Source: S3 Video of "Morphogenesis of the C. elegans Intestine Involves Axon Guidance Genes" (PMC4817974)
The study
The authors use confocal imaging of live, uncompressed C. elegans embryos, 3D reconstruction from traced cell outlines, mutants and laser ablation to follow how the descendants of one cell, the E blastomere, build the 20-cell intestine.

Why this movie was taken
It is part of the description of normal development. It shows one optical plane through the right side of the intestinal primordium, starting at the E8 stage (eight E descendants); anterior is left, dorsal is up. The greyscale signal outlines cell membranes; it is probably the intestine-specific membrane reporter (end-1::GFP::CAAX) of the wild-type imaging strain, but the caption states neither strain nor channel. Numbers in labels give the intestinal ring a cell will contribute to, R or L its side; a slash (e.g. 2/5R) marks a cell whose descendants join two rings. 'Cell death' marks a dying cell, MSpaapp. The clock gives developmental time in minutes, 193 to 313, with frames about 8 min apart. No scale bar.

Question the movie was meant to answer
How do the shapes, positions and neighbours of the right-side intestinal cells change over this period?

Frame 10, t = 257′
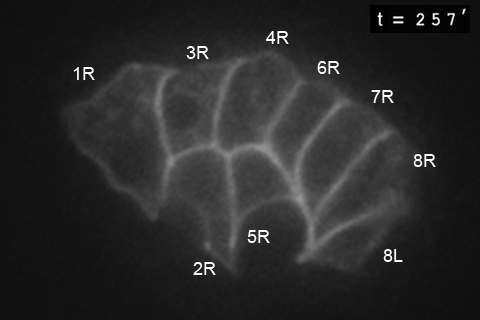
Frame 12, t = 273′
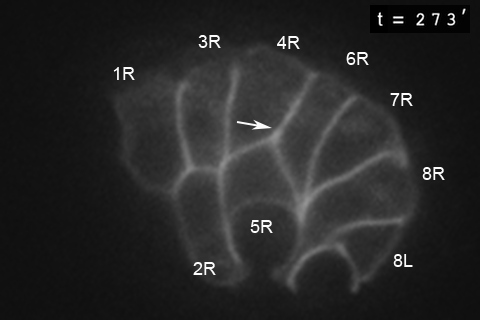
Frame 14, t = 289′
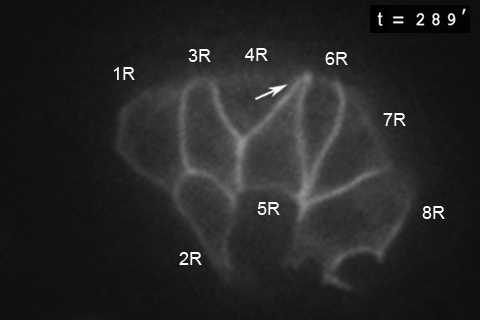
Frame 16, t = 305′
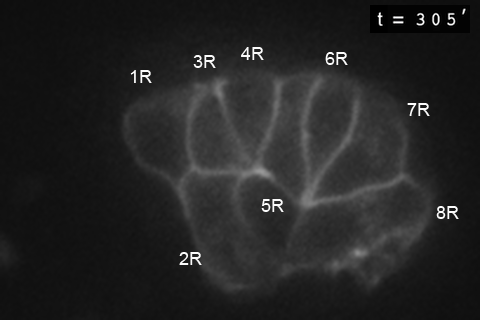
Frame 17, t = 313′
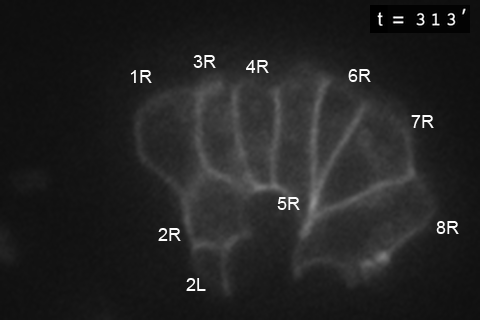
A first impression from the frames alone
3R's dorsal end narrows sharply, partly reopens, then narrows again. Seen: 3R is broad dorsally at 273', and its side borders converge almost to a point at 281'. At 289' it is bullet-shaped, with a dorsal arch about as strong as its lateral borders. It is slightly open at 297', nearly pointed again at 305' and wider at 313'. The notes follow 5R and 3R's ventral end but not this. A free surface should be a single labelled membrane and look faint, so a strong arch suggests a second intestinal membrane over 3R. Inference: 1R, 4R, a left cell or a thin 2R process may transiently cap 3R, or 3R's dorsal surface may contract in pulses. This happens at the site 2R must later enter. At 8 min sampling, a change of plane could also produce it.

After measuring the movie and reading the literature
Gut cell 3R pinches dorsally; second dip unexplained
A gut cell called 3R pinches in its upper surface while a neighbour moves up, which the paper already describes; whether the brief second pinch in this one movie is a real shape change or an effect of viewing depth cannot be settled.

As 5R pushes up between 4R and 6R, 3R narrows at its upper end. In this one embryo its width near the top falls from 49 px at 273' to 3 px at 281'; slightly lower it runs 51, 21, 27, 29, 13, 29 px from 273' to 313'. The reader's sequence is in the pixels. The second narrowing lasts one frame and involves only the top 16 px.

The brightness claim fails at the frame cited. At 289' the arch stands 15 above cytoplasm, against 28 and 46 for side borders and 11-12 for free surfaces. At 305-313' arch and borders are equal, but the borders have faded, so this neither shows nor excludes a covering membrane.

The main narrowing is a known event. In the authors' reconstruction, S1 Video, both int3 cells (2 of 2) lose and regain roof area: 3R goes from 3380 px at 265' to 1302 at 297' and 3080 at 313'. No cell lies over 3R there. The paper states that int3 dorsal surfaces constrict markedly during int5 intercalation, marks it in Fig 4C and 4D with 3L's reopening at 305', and uses it for staging. Its driving force is untested here.

The second dip is not explained. It is absent from 2 of 2 testable movies: S1, and S4, which shows only 34, 27, 32 px. In S1, 17 of 20 fixed planes never re-narrow before 313', and the other three do so by at most 13%. That suggests it is not a regular event. A shift of section was my first answer, because roof width differs about twofold between planes. But the direct test went against it: between 297' and 305' S1 cannot give less than 0.86, or 1.20 with a small shift, while S3 drops to 0.45. Only if S3 lags S1 by about one 8 min frame does S1 allow a drop to 0.50. The silhouette does not jump at 305' either. What is seen is that the 1R/3R border moves back 14 px at the top and 6 px lower down, while the 3R/4R border stays; then 3R reopens as 4R narrows from 60 to 41 px, as expected from the reported int4 constriction. One wild-type embryo of about 15 in Fig 6F has two separate int3 'detached' intervals, so repeated loss of roof area can happen.

A link to 2R entry is not supported: the paper says cells flanking 2L do not constrict during int2 intercalation. Verdict: the main event is real and already reported; the extra dip is one frame in one embryo, with section and real shape change both open until the z-stack is examined.

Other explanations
1. Real second narrowing of 3R's top, by renewed contraction or by 1R pushing back. About 0.35 for any real shape change; about 0.15 for an actual contractile pulse. For: it exceeds tracing error; the 1R/3R border moves 14 px at the top and only 6 px lower down; fixed or slightly shifted S1 planes do not give it; one of about 15 wild-type embryos in Fig 6F has two separated int3 'detached' boxes around int5 intercalation. Against: in S1, 17 of 20 fixed planes never re-narrow between the minimum and 313', and the other 3 re-narrow only to 0.87-0.96; S4 shows only 34 -> 27 -> 32 px; one frame; no myosin signal. S1 planes do vary after 313' (ratios down to 0.39), so smoothness is not absolute.

2. 1R or 4R caps 3R. About 0.07; brief loss of 3R's roof contact at 281' about 0.1. For: near-point apex at 281', apex height 35 against free 19, arch equal to borders at 305-313', detached category in Fig 6F. Against: 289' arch at single-membrane level (15 against 11-12), 3R on the roof in S1 at every timepoint.

3. 2R process over 3R. <0.02. 2R is ventral here through 313'; in S4 its bright process runs between 1R and 3R.

4. Left cell from rotation. <0.03. Text dates rotation from about 337'; Fig 8A already shows some clockwise movement of 3R under the hypodermis at 289', but of 3R itself, not a left cell over it.

5. No real narrowing at all. About 0.02. Excluded for the first narrowing by S1 and the roof sections of Fig 4D, though those may be other embryos.

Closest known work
PMC4817974 (source, opened): nearest. Same cell, stage and movie; int3 constriction and its reversal are reported and marked. Left over as unreported: only the one-frame, top-16-px re-narrowing at 305' in 1 of 1 S3 embryo.
PMC3764189 (opened, keyword passages): same lab, lamellipodia-led intercalation and apical constriction in pharynx/valve; the passages returned contain no int3 dorsal constriction.
PMC7403717 (search abstract only, not opened): pulsed apical constriction with ratcheting or relaxation elsewhere; only a general precedent for a pulse.

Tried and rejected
- First tracking script failed on indexing; fixed in a check.
- My first account of the second dip as most likely a plane shift was weakened by a check: S1 at the same clock times cannot give the 297' -> 305' drop (0.86 at best, 1.20 with a small shift, against 0.45 seen). It is now one of two open explanations.
- Arch brightness as a membrane count: usable at 289' only.
- S4: late window only; automatic peaks also pick up 2R and drawn arrows, so only the 3R borders were used.
- S1 4R/4L areas broke up with shading and were not used.

